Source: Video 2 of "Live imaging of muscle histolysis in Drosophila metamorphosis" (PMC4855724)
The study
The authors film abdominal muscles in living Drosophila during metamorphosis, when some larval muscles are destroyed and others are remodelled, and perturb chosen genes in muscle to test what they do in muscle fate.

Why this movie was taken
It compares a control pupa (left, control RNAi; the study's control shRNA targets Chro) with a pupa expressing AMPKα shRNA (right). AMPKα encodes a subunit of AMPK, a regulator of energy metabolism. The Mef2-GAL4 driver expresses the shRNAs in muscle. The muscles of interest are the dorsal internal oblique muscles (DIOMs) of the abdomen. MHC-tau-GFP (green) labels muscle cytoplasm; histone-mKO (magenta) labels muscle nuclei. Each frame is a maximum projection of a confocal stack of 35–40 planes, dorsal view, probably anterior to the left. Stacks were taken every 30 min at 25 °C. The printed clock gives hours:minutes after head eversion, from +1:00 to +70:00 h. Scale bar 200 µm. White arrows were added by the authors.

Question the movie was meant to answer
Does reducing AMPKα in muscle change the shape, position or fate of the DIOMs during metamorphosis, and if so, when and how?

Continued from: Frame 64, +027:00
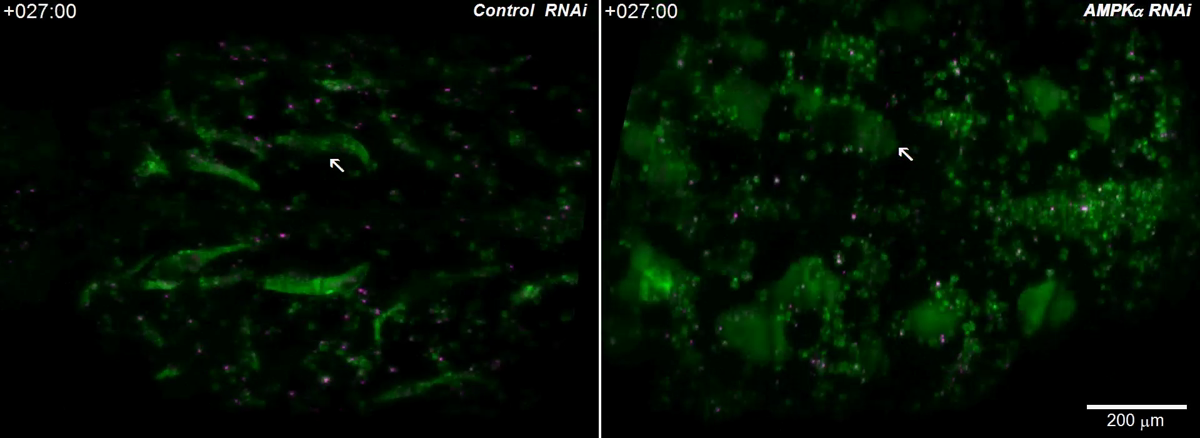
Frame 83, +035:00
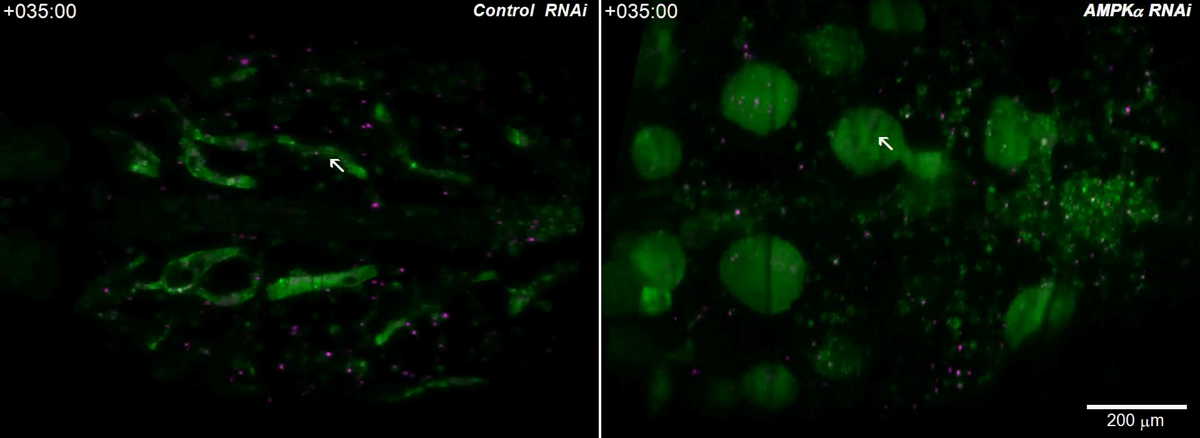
The AMPKα RNAi DIOMs now prove to be intact, and most are almost spherical. Between about +29:30 and +35:00, smooth-edged bodies roughly 100–150 µm wide come clearly into view, keeping MHC-tau-GFP and several histone-mKO nuclei. One of them slides in from the lateral edge and moves more than 100 µm toward the midline between +30:00 and +34:00 while its neighbours stay put, so it has lost its anchorage to the body wall. The arrowed one becomes distinct last, with a neck to a smaller lobe. My breakdown readings at +18:30 and +27:00 therefore look wrong: these fibres were probably deep or hidden, so their sudden sharpness need not mean sudden rounding. Lost end anchorage or a failed longitudinal cytoskeleton would let membrane tension round them up. Their bulk also suggests poor atrophy, plausible if AMPK normally drives autophagy, though volume is not measured. The straight dark line crosses bodies on both sides at one level and is probably an overlying shadow. The most posterior body stays angular and keeps its own slanting cleft, so that is a real fold or two bodies pressed together.

Control DIOMs stay elongated, the arrowed fibre's partner now only about 45 µm wide. Some open into loops around round dark spaces, perhaps splitting or parting around unlabelled fat cells. Transverse stripes return in the partner. Loose debris thins in the knockdown, but its posterior midline cluster persists.

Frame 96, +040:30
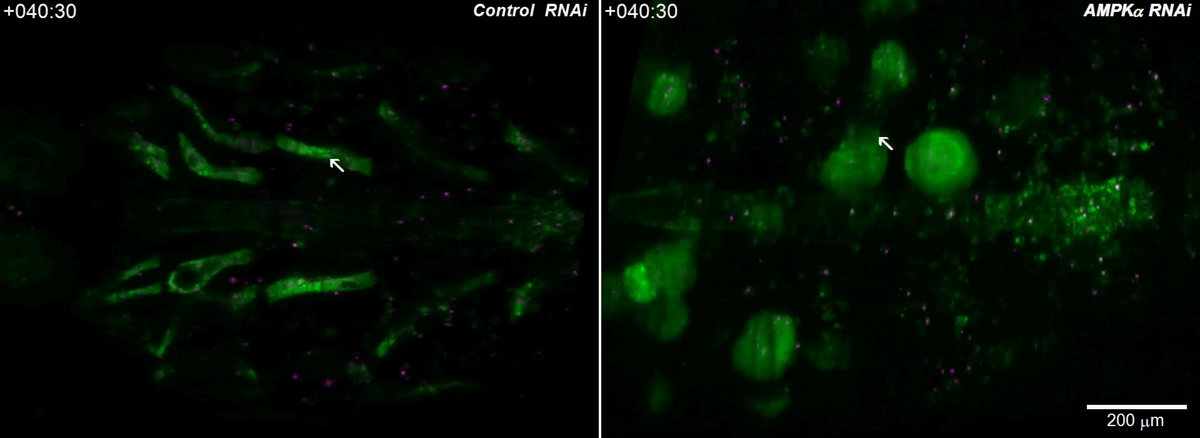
More AMPKα RNAi DIOMs are now drifting, and one loses part of itself. The sphere anterior to the arrowed one slides posteriorly from about +37:00 and becomes two-lobed by +37:30 to +38:00. Its leading lobe touches the arrowed sphere by +38:30 and then passes to its lateral side. Its trailing lobe fades by +38:30 to +39:00, leaving a loose cluster of histone-mKO nuclei amid faint MHC-tau-GFP granules that stays there to +40:30. Probably a piece of the fibre pinched off and broke down, although two overlapping bodies parting is possible. By +40:30 the arrowed sphere has moved off medially. The angular posterior body and other posterior spheres fade gradually, which fits sinking. Haemolymph flow, heartbeat or body movements could carry such untethered fibres. The "smaller lobe" I described at +35:00 fills out by about +37:00 and then parts cleanly, so it was a separate sphere coming into view. The straight dark lines hold their level while spheres move beneath them, confirming shadows. Touching spheres stay distinct, with no sign of fusion.

Control DIOMs keep their segmental places. The arrowed fibre straightens into a thicker, blunt-ended bar and one loop closes, consistent with retained anchorage and perhaps early regrowth, though turning could contribute. The knockdown's posterior debris spreads along the midline, probably beside the heart.

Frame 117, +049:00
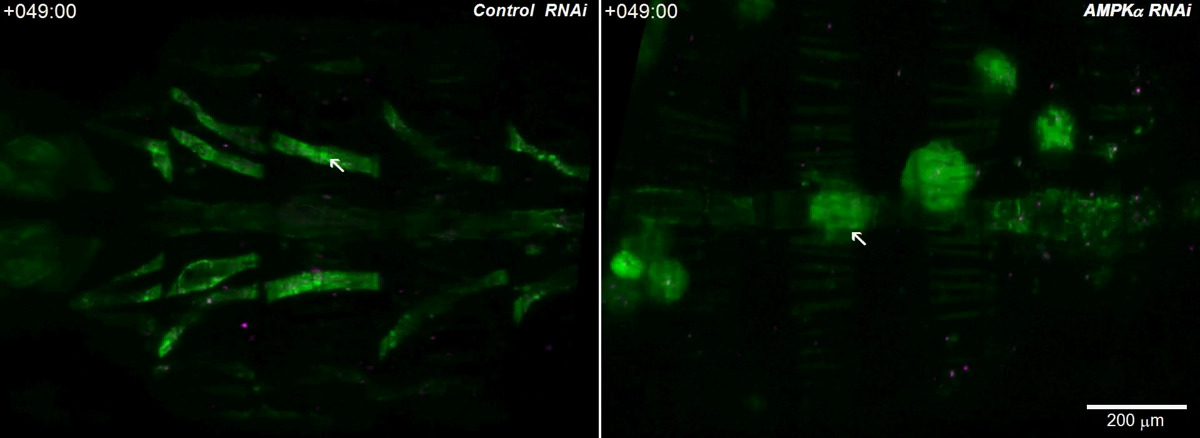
Both pupae now move from clearing debris to building muscle. In the AMPKα RNAi pupa, segmental rows of thin, parallel anteroposterior fibres appear faintly around +46:00 and are distinct by +49:00. These are probably adult dorsal muscles formed from myoblasts and switching on the MHC reporter, so AMPKα knockdown does not visibly block new myogenesis. Such rows are much less obvious in the control, perhaps from depth or age.

The knockdown DIOMs stay rounded. The arrowed sphere moves to the midline by about +43:00 and then stays there, its sides flattened where it meets the now visible heart tube, so it is probably lodged against the heart. Its large neighbour hardly moves, while several lateral spheres leave view and another appears posteriorly by +47:30, consistent with continued drifting.

Control DIOMs become straighter, blunter bars at fixed segmental positions, supporting anchored regrowth. Loose MHC-tau-GFP granules and histone-mKO spots dwindle in both pupae, probably through phagocytic clearance.

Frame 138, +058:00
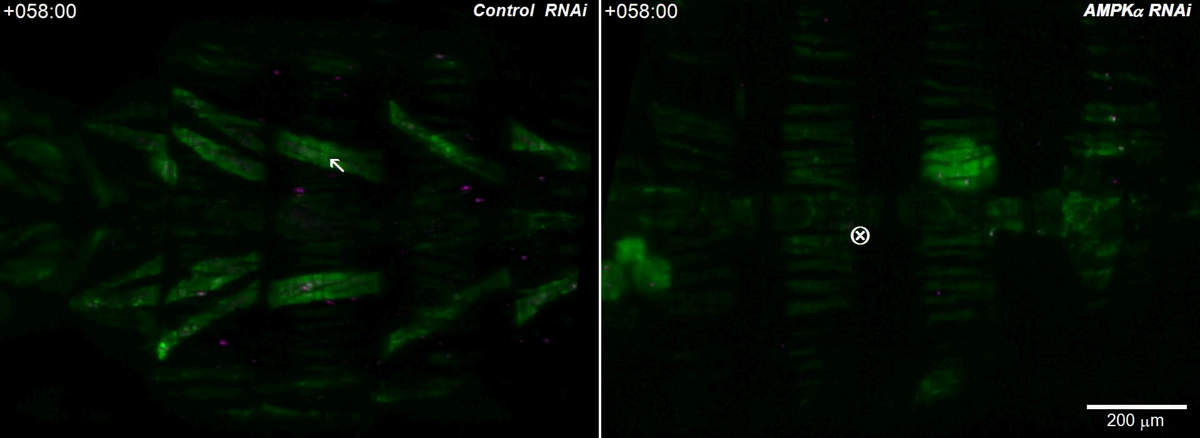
The AMPKα RNAi DIOMs are now vanishing abruptly while adult myogenesis continues around them. The arrowed sphere stays at the midline, bright, until +56:30 and is gone in the next time point at +57:00, where the authors' crossed circle marks its absence. No MHC-tau-GFP body or fragments remain, but a weak histone-mKO patch lingers at its place to +58:00. Loss of all cytoplasmic label within half an hour, with nuclear signal left behind, favours sudden rupture or collapse over an intact sphere drifting off, though one movie cannot prove it. My "lodged against the heart" reading therefore holds until it was lost. Another sphere enters from the side between +49:00 and +52:00, drifts medially, and disappears just as abruptly between +55:30 and +56:00; the posterior pair leaves more gradually by +54:00. The large neighbour shifts posteriorly and its outline flattens and shrinks slightly, with longitudinal dark streaks probably cast by overlying adult fibres.

Control DIOMs keep their segmental places and broaden into straight-edged bars with histone-mKO nuclei along them, consistent with anchored regrowth. Thin adult fibres now appear there too, notably by +55:00, so their earlier faintness probably reflected age or depth. In the knockdown these rows sharpen, so the muscle-driven shRNA visibly spares their formation.

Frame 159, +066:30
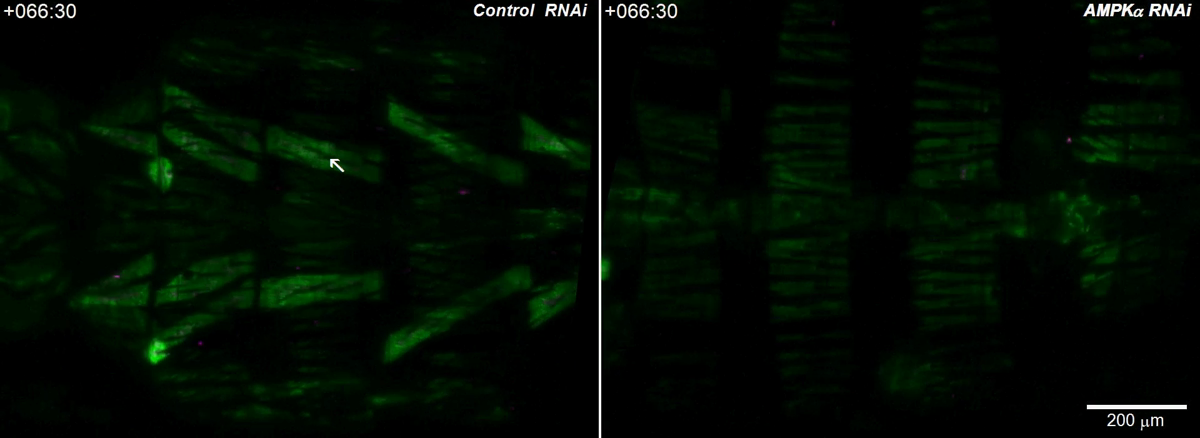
The AMPKα RNAi pupa has now lost its last large DIOM sphere from the dorsal view, while its adult musculature keeps filling in. That sphere has slimmed slightly but holds its place, bright, to +66:00 and is gone at +66:30. It leaves intact adult fibres and no MHC-tau-GFP fragments, but a small histone-mKO cluster remains where it lay. At the arrowed sphere's old site beside the heart, a histone-mKO cluster likewise shows from about +59:00 to +61:00. Nuclei staying behind while the cytoplasmic label goes within half an hour favours sudden rupture of the fibre over sinking whole, although the nuclei cannot be traced individually. The fibres uncovered there support the idea that its dark streaks came from overlying muscle. An anterior cluster also slips out at the pupa's edge, and a dim lateral body persists, so some rounded DIOMs probably survive out of view. Adult fibre rows become broader and more continuous beside the heart, consistent with continued growth.

Control DIOMs remain straight, blunt-ended bars spanning their segments, as expected of anchored fibres. Small bodies at one anterior segment boundary round up and brighten on both sides, first on the arrowed side by about +60:30. Another control pupa from the same study shows such bodies at a matching boundary, so they are probably normal short fibres or fibre ends contracting, unlike the large free spheres.

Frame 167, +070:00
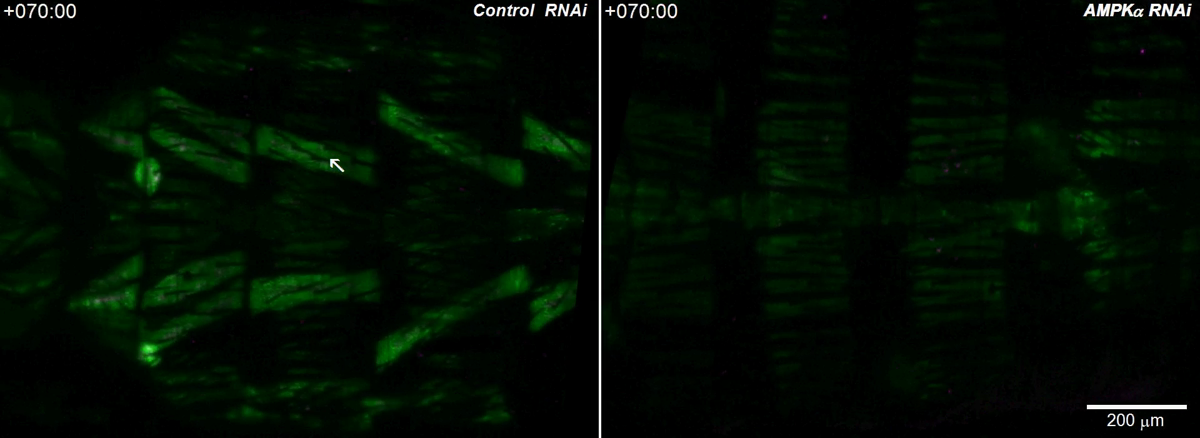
The system has settled into two stable outcomes. Control DIOMs remain straight, blunt-ended bars at fixed segmental positions, as expected of anchored fibres that have regrown. The rounded MHC-tau-GFP-bright bodies at the anterior segment boundary neither drift nor break up, and one still joins an oblique fibre, so at least that one is probably a swollen or contracted fibre end that is still tethered.

In the AMPKα RNAi pupa, no DIOM regains an elongated form. The histone-mKO cluster at the last large sphere's site stays in place without MHC-tau-GFP around it to +70:00, dwindling at the end, which strengthens the case that this fibre died there and did not sink whole. The last cluster at the anterior edge leaves view by +68:00, the dim lateral body fades, and a hazy body is visible in a posterior gap, fitting rounded fibres at varying depth. Adult fibre rows stay in place beside the heart.

Overall, AMPKα knockdown spared visible histolysis and adult myogenesis, but DIOMs rounded, drifted and, in at least some cases, probably died. AMPK therefore seems needed to keep remodelling DIOMs elongated, anchored and alive. Blocked autophagy alone is an unlikely cause, since silencing autophagy genes gives thicker, bulging but still elongated DIOMs (PMC4785973); cytoskeleton, attachment and energy failure remain open in this pair of pupae.

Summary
Metamorphosis destroys some larval abdominal muscles, remodels the DIOMs and builds adult muscle. In both pupae, doomed fibres fragment into MHC-tau-GFP-positive globules, clearing space around the medial DIOMs by about +8:30 and breaking up the control's lateral sheet by about +12:00; unlabelled phagocytes probably remove much of the debris.

Control DIOMs bow into crescents from about +13:00 to +15:30, thin unevenly to slender fibres, and regrow as straight bars. The arrowed fibre's partner narrows from about 90 µm at +12:00 to 40 µm at +40:30, then widens to about 60 µm by +58:00. They hold their segmental places throughout, as expected of fibres that stay attached, dismantle part of their contents and regrow.

AMPKα RNAi DIOMs begin to bow around +15:00, then lose their elongated outline between about +15:30 and +18:30. By +35:00 most are smooth, multinucleate, nearly spherical bodies 100–150 µm wide. Some drift from about +30:00, showing they are untethered. From +56:00 to +66:30 three bright spheres vanish, each between time points half an hour apart; two leave a histone-mKO cluster in place. Meanwhile, rows of thin, probably adult fibres appear from about +46:00 and persist beside the heart to +70:00.

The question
Largely answered for shape and position. The DIOMs of both pupae match through +8:30, diverge by +15:30 to +18:30, and differ unmistakably at +35:00, when control fibres are elongated and in place. The small lag in bowing means little, because two other control pupae from the study bow later still. Those controls stay elongated when the knockdown rounds, so rounding is not normal variation in timing. Drift from +30:00 points to lost anchorage. At +70:00 the control has straight oblique bars where the knockdown has none. Fate is partly answered: abrupt loss of cytoplasmic label with nuclear signal left behind suggests that some spheres rupture and die, while others fade gradually and may only sink. Blur between +15:30 and +30:00 hides much of the rounding. The mechanism is not shown, and one knockdown pupa with one shRNA cannot exclude individual variation or off-target effects.

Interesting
First, rounded DIOMs stay whole for many hours and then some disappear within half an hour, whereas dying larval muscles crumbled over about two hours. Late death may therefore be rupture of detached fibres and not redirected histolysis. I am confident of the abrupt loss, less so of death. Blocked autophagy alone is unlikely, since it leaves DIOMs bulging but elongated (PMC4785973). Integrin and tendon markers, a membrane-integrity dye, faster imaging and late dissection would test this.

Second, segmental fibre rows form in the knockdown although Mef2-GAL4 should also drive the shRNA in developing adult muscle. AMPK may matter mainly for remodelling existing fibres, or knockdown may be weak there. I am confident the rows form, not that they are normal; measure AMPKα levels, sarcomeres and contraction.

Third, control DIOMs bow symmetrically before thinning, and the other control pupae do so too, hours later; some here form loops around round dark spaces by +35:00. Slack fibres may be bent or split by fat body, or local dismantling may open holes. I am confident of the bowing, but its cause is a guess. Labelling fat body and attachments, or cutting one fibre end, would help.

